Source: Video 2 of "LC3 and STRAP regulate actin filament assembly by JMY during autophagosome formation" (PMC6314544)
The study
The authors use live imaging of cultured human U2OS cells, knockout lines and purified proteins to ask how the actin nucleation factor JMY is controlled in the cytoplasm, and how the autophagy protein LC3 and the JMY-binding protein STRAP bear on this.

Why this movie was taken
It is one of the two-protein controls for a three-protein experiment; only LC3 and JMY are tagged here. The cell expresses GFP-LC3 (green; LC3 marks autophagosomal membranes) and JMY-mCherry (red). It is a single merged panel, so places with both signals look yellow. Actin is not labelled. Spinning-disk confocal, 60× objective, 37°C, one frame per second; printed clock 0 to 59 s, 60 frames. Scale bar 5 µm. White arrowheads were added by the authors. The caption does not say whether this cell was fed or starved (starved cells in the study were imaged in HBSS with 100 nM Bafilomycin A).

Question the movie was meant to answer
How are the LC3 and JMY signals distributed relative to each other, and what, if anything, do the labelled structures do over one minute?

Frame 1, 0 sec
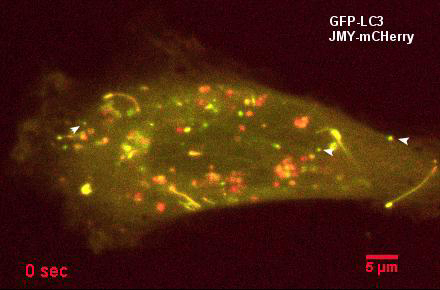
This human U2OS cell carries two partners in autophagy. LC3, once coupled to lipid, sits on forming and finished autophagosomes. JMY nucleates actin filaments itself and also activates the Arp2/3 complex. From other work, a short LC3-binding motif in JMY brings it to autophagosomes, where its actin-nucleating domains help them mature (PMC4532831). Whether that actin also drives movement, and what STRAP does to it, are open here. With neither STRAP nor actin labelled, this control asks where LC3 and JMY meet and whether those structures move.

At the start, both proteins are partly diffuse in the cytoplasm and partly concentrated on structures of several kinds. Small puncta, including those at the arrowheads, are mostly LC3-rich, some with JMY. Larger round bodies, often clustered, are JMY-mCherry-dominant. These may be JMY-rich membranes, but could also be acidic autolysosomes in which GFP is dimmed and mCherry survives (EGFP weakens in acid, PMC4207750), if acidification was not blocked.

Most striking, several structures have long, curved tails. One near the cell's narrowing end has a compact, double-positive head and a tail roughly 9 µm long; another arcs near the upper edge. Their shape suggests actin comet tails carrying JMY, with LC3 membrane at the head, but tubules or bundles remain possible. One frame cannot show whether they are moving.

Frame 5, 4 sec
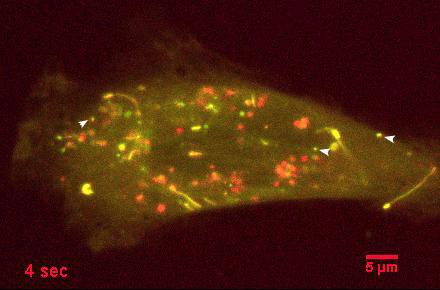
The three arrowed LC3 puncta are moving, at different speeds. The one along the narrowing cell margin travels about 1.8 µm in 4 s, steadily at nearly 0.5 µm/s. The punctum at the broad end hardly moves at first, then covers about 1.5 µm in total, while the one beside the bright V-shaped structure creeps about 0.5 µm. The two faster puncta head inward from opposite ends, and two unmarked LC3-bearing puncta near the cell centre also shift while elongating. This is too persistent for random jitter. JMY-driven actin assembly could push them, but dynein pulling along microtubules would fit the inward direction too, and actin is unlabelled.

The long-tailed structure advances head-first, away from its tail, at only about 0.1 µm/s, which strengthens the comet interpretation. The large JMY-dominant bodies stay nearly in place, so a strong JMY signal alone does not predict movement.

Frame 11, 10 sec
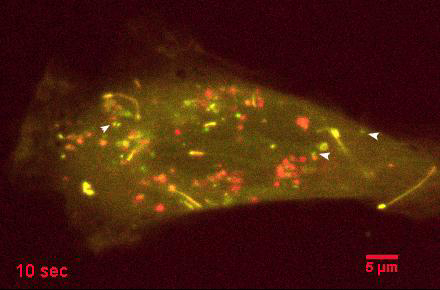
The LC3 puncta keep travelling, each at its own pace, and two of them run head-on into each other. The arrowed one at the broad end has sped up, covering about 3.5 µm in 6 s (roughly 0.6 µm/s). A second LC3 punctum comes the opposite way from beside the arched structure at a similar speed, about 0.55 µm/s, and by 10 s the two lie side by side. Opposite runs at matching speeds fit dynein and kinesin on microtubules better than one shared flow; whether the puncta are docking or only passing is unclear. The punctum along the narrowing margin continues inward at about 0.4 µm/s but dims steadily, probably by leaving the focal plane rather than losing LC3. The third creeps less than 1 µm. An LC3-rich rod near the centre glides about 2 µm, overlapping its small LC3 neighbour; fusion is not shown.

The long-tailed structure now gives a useful clue: its head advances about 0.7 µm while the far tip stays put, so the tail lengthens. New filaments assembling behind the head would do this, although a membrane tubule being drawn out would too. The arched structure barely moves, so a tail does not guarantee propulsion, and the JMY-dominant bodies remain largely stationary.

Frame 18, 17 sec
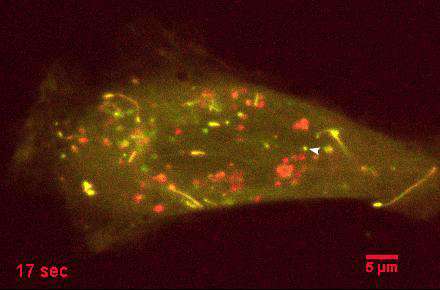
The LC3 vesicles move in bursts rather than at fixed speeds. The slow punctum beside the V-shaped structure now accelerates away from it, covering about 1.6 µm in 7 s, mostly after 12 s, while a larger double-labelled body next to it shifts the opposite way, so this is not whole-cell drift. Intermittent motor engagement or bursts of actin assembly would both fit.

The two puncta that met at the broad end overlap fully at 11 s as one brighter spot. From then on only one spot can be followed; it is dimmer again, hardly moves, and is lost after about 15 s. Both runs therefore end where they meet. Fusion or docking is possible, but one punctum may simply have left the focal plane, so fusion is not shown. The marginal punctum is also lost after about 12 s, close to the V-shaped structure.

The central LC3 rod moves about 0.6 µm beyond its small LC3 neighbour and separates clearly, so that encounter was only a passing.

The long-tailed structure's head continues at about 0.1 µm/s with its far tip fixed, so its tail still lengthens. The JMY-dominant bodies mainly rearrange locally.

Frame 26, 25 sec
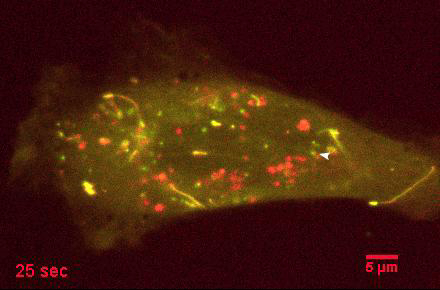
The remaining arrowed LC3 punctum reverses and keeps moving intermittently. It covers about 0.8 µm toward the V-shaped structure in the first 3 s and some 1.5 µm by 23 s, then slows and finally veers, ending among other LC3 puncta beside a double-labelled body. Losing its driving force or meeting an obstacle would both fit, and fusion is not shown.

The arched structure's double-labelled upper end stays fixed while an LC3-positive bead at its lower end moves gradually away, about 0.8 µm in 8 s. The long-tailed structure's head likewise advances about 0.6 µm with its far tip fixed. This slow, similar pace suggests shared mechanics, perhaps filament assembly behind an LC3-bearing front, though drawn-out membrane tubules still fit.

The compact JMY-dominant cluster below the arrowed punctum loosens into a chain of round bodies, so it was at least partly separate bodies packed together; independent tugging by motors is likely. Since the first seconds this cluster has also lost most of its LC3 signal, now barely above the surrounding cytoplasm, while its JMY signal has hardly changed. That is not simple defocus. GFP bleaching or dimming in acid, or loss of LC3 from these bodies, would fit.

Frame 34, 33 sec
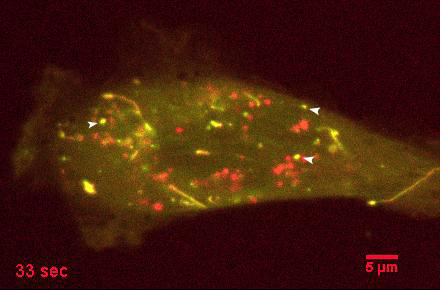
The LC3 punctum that had approached the V-shaped structure reverses and runs away from it, covering about 2.5 µm, more than half in the first 3 s, before slowing beside a JMY-dominant cluster. Its LC3 and JMY signals brighten together, in roughly the proportion it showed earlier, so a return to the focal plane explains the gain better than fresh JMY recruitment; JMY probably rode on this LC3 structure all along. The reversal fits opposing microtubule motors, though renewed actin assembly on another side would also work.

At the broad end, a double-labelled punctum emerges near 30 s and moves about 1 µm outward in 3 s. Its rapid brightening suggests entry into focus rather than new autophagosome formation. A third marked punctum, near the upper margin, has barely been followed yet. The central LC3 rod's small LC3 neighbour lies against it again by 33 s.

The arched structure's LC3-bearing lower end advances another 1 µm while its upper end stays fixed. The long-tailed structure's head slows to about 0.3 µm in 8 s. Its far end, fixed until about 30 s, now extends to the image edge, by growth there or by more of it coming into focus, so further lengthening cannot be judged. Some JMY-dominant bodies spread into smaller ones, again suggesting clusters.

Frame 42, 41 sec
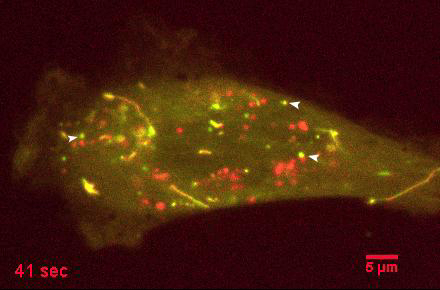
The LC3 structures now show two kinds of transport: long, directed runs and short back-and-forth moves. The broad-end punctum continues outward for about 4 µm in 8 s, then dims and looks mostly LC3-rich. The upper-margin punctum runs about 3 µm away from the narrowing end at roughly 0.4 µm/s. These long, fairly even runs, without an obvious tail, fit microtubule motors at least as well as actin pushing. The third punctum drifts on for about 1 µm, still away from the V-shaped structure and into the edge of the JMY-dominant cluster, then reverses near 37 s and heads back toward the V for about 1.5 µm, as if pulled by opposing forces or loosely tethered; it keeps some JMY signal throughout.

A small double-labelled punctum reaches the end of the central LC3 rod at about 35 s, touches it, and then settles just below that end. The rod's LC3 neighbour stays against its side too, so these contacts last longer than a chance crossing, although all three remain distinct.

The tailed structures remain much slower. The arched structure's LC3-bearing lower end advances about 0.8 µm, while the long-tailed structure's head nearly stalls, so the two are not driven in step. The double-labelled body at the broad end stretches into a bent rod, indicating a flexible tubule or filament bundle. An elongated LC3-rich structure appears in the narrowing region, probably coming into focus.

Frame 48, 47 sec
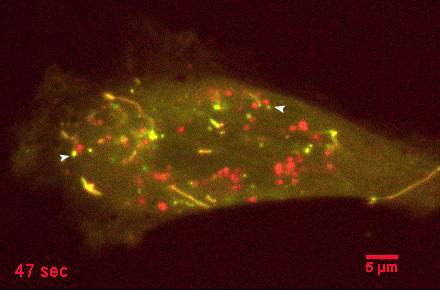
The moving LC3 structures and JMY-rich bodies cross paths without joining. The broad-end LC3 punctum travels about 3 µm at a steady 0.5 µm/s, overlaps a JMY-dominant body around 43–45 s, then emerges beyond it. It looks most strongly double-labelled during the crossing, so a brief merged signal can be overlap rather than JMY recruitment. A second LC3 punctum follows outward, about 2 µm in 4 s; a shared microtubule track would explain this well. The upper-margin punctum continues at roughly 0.4 µm/s and dims as it reaches JMY-dominant bodies.

The third punctum continues toward the V-shaped structure, moving about 1 µm, while a small LC3 punctum leaves that structure's side to meet it. By 45 s they sit side by side but remain distinct: contact or tethering is possible, fusion is not shown.

The long-tailed structure's head stays nearly stalled, and LC3 signal begins to appear at its far end, at the image edge. The arched structure's lower end advances only about 0.5 µm. A small LC3 punctum appears beside that end, either budding off or passing.

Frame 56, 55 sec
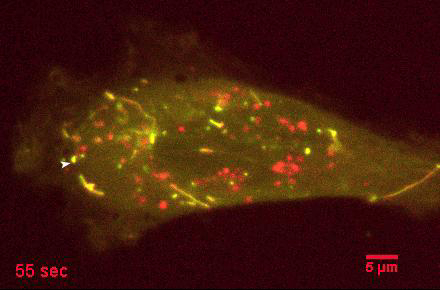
The encounters between travelling LC3 puncta come apart again, so contact here has not led to visible fusion. The small LC3 punctum that met the third arrowed punctum leaves it after about 50 s and heads back toward the V-shaped structure, roughly 2.5 µm in all, while its partner stays behind, bright and still double-labelled. Brief tethering or chance crossing on shared tracks would both fit. At the central LC3 rod, by contrast, both small neighbours stay close by without merging.

The upper-margin punctum passes between JMY-dominant bodies at 50–52 s, looking double-labelled only there. An LC3 punctum beyond them by 54 s is probably the same one, since the distance matches about 0.45 µm/s, again favouring overlap over JMY recruitment.

The broad-end punctum's outward run ends: it goes about 1 µm further by 51 s and then holds, perhaps because its track ends near the cell edge. The LC3 punctum following it crosses the same JMY-dominant body, stops less than 1 µm behind it at 52–54 s, then starts back inward. The nearby double-labelled rod stretches slightly and bends, as a flexible tubule or bundle could.

The long-tailed structure's head remains stalled and dims, while a bright LC3-rich bead now sits at its far end, so LC3 marks both ends of a JMY-bearing stalk, as in the arched structure. That weakens a simple picture of one head pushed by one tail. The arched structure's lower end gains only about 0.5 µm.

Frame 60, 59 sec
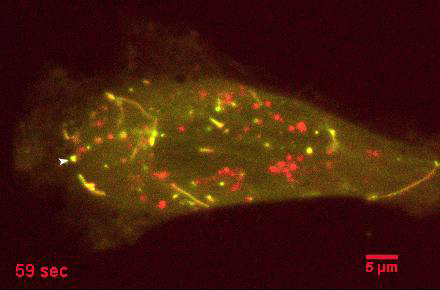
The JMY-dominant bodies, so far mostly local movers, may be capable of a fast run. One that appears at 57 s on the narrowing side of the V-shaped structure moves outward about 2–2.5 µm by 59 s, mostly in the last second, looking stretched and without obvious LC3. If it is one body, 1–2 µm/s suits a microtubule motor better than actin pushing, but two steps cannot prove identity. Another JMY-dominant body moves almost 2 µm to meet a neighbour at the lower edge of the cluster below the third punctum, but no fusion is resolved.

Among the LC3 structures, the arrowed broad-end punctum has stopped, while its former follower moves back inward nearly 2 µm and another unmarked LC3 punctum runs outward at a steady 0.5 µm/s, so the machinery still works there in both directions and the halt is local. The double-labelled third punctum barely moves. The long-tailed structure's head stays stalled, and the LC3-rich bead remains at its far end.

Over the minute, LC3 and JMY share some puncta and most elongated structures, yet JMY on a structure does not predict its motion. Slow lengthening behind LC3-bearing ends fits actin assembly, but unlabelled actin leaves this unproven.

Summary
LC3 marks autophagosomal membranes, and an LC3-binding motif brings JMY there (PMC4532831). In this cell the two proteins occupied three populations that behaved differently. Small LC3 puncta, many carrying some JMY, made directed runs at about 0.4–0.6 µm/s, with pauses and reversals. One left the V-shaped structure, approached it again by 23 s, ran away until 37 s, then returned toward it and stopped near 47 s, carrying JMY throughout. Another ran outward at the broad end from 30 to about 51 s, then stopped.

Elongated double-labelled structures changed slowly. The long-tailed structure's head advanced about 2.5 µm by 33 s and then stalled; from about 45 s an LC3-rich bead also appeared at its far end. The arched structure's lower end advanced about 4 µm over the minute while its upper end stayed fixed. Round JMY-dominant bodies mostly jostled locally, although one may have moved 2–2.5 µm between 57 and 59 s.

Encounters produced no resolved fusion. Two puncta that met head-on at 11 s became one visible spot, which fusion or loss of one from focus would explain; others separated or stayed side by side. Microtubule motors probably explain the fast runs, since LC3 vesicles elsewhere make comparable excursions of a few micrometres in 5–10 s (PMC8732932). Actin assembly could explain the slow extension, but neither system was labelled.

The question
The movie answers this partly. LC3 and JMY overlap selectively: they share most elongated structures and some puncta (0, 33 and 59 s), while other puncta are mainly LC3 and many round bodies mainly JMY. LC3 puncta often move over several micrometres (0–10 s, 33–47 s), whereas elongated structures extend slowly (compare 0, 33 and 59 s). JMY does not predict motion: a double-labelled punctum can run or sit still. Some apparent overlap is only crossing (43–45 s). The mechanism, and JMY's need for LC3, remain unanswered without actin, perturbation or separate channels. The study's F-actin movie shows small JMY puncta with short actin tails, so actin-driven motion is plausible here too. STRAP's effect requires comparison with the three-protein movie.

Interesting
1. A compact double-labelled body at the broad end becomes lobed by 10 s and a curved rod about 5 µm long by 59 s, with thin ends on both sides. It could be a tubulating autophagic membrane or a JMY-bearing filament bundle. The change is clear, though reorientation could contribute; its nature is uncertain. Actin and membrane dyes, Arp2/3 inhibition and correlative electron microscopy would test this.

2. The long-tailed structure's head loses LC3 and JMY brightness together as it stalls (33–59 s), while its stalk persists and an LC3-rich bead appears at the opposite end. LC3 at both ends, as on the arched structure, suits a tubule or bundle with membrane at each tip as well as a comet; a separate LC3 vesicle arriving is possible too. Confidence is low. Z-stacks with labelled actin, a wider field, and photobleaching marks on the stalk would separate these.

3. The clearest JMY-dominant bodies lose their LC3 signal down to about cytoplasmic level, mostly in the first 25 s, while their JMY stays nearly constant and the central LC3 rod does not fade. Defocus therefore cannot explain it alone. They may be acidic autolysosomes dimming GFP, bodies whose little GFP bleaches, or JMY compartments shedding LC3. Similar JMY-dominant bodies appear in the starved panel of the three-protein movie; if that cell had Bafilomycin, as the study's starved cells did, acid is not needed to make them. Confidence is high that the signal falls, low on why. LAMP1, a pH-stable LC3 tag and Bafilomycin would help.

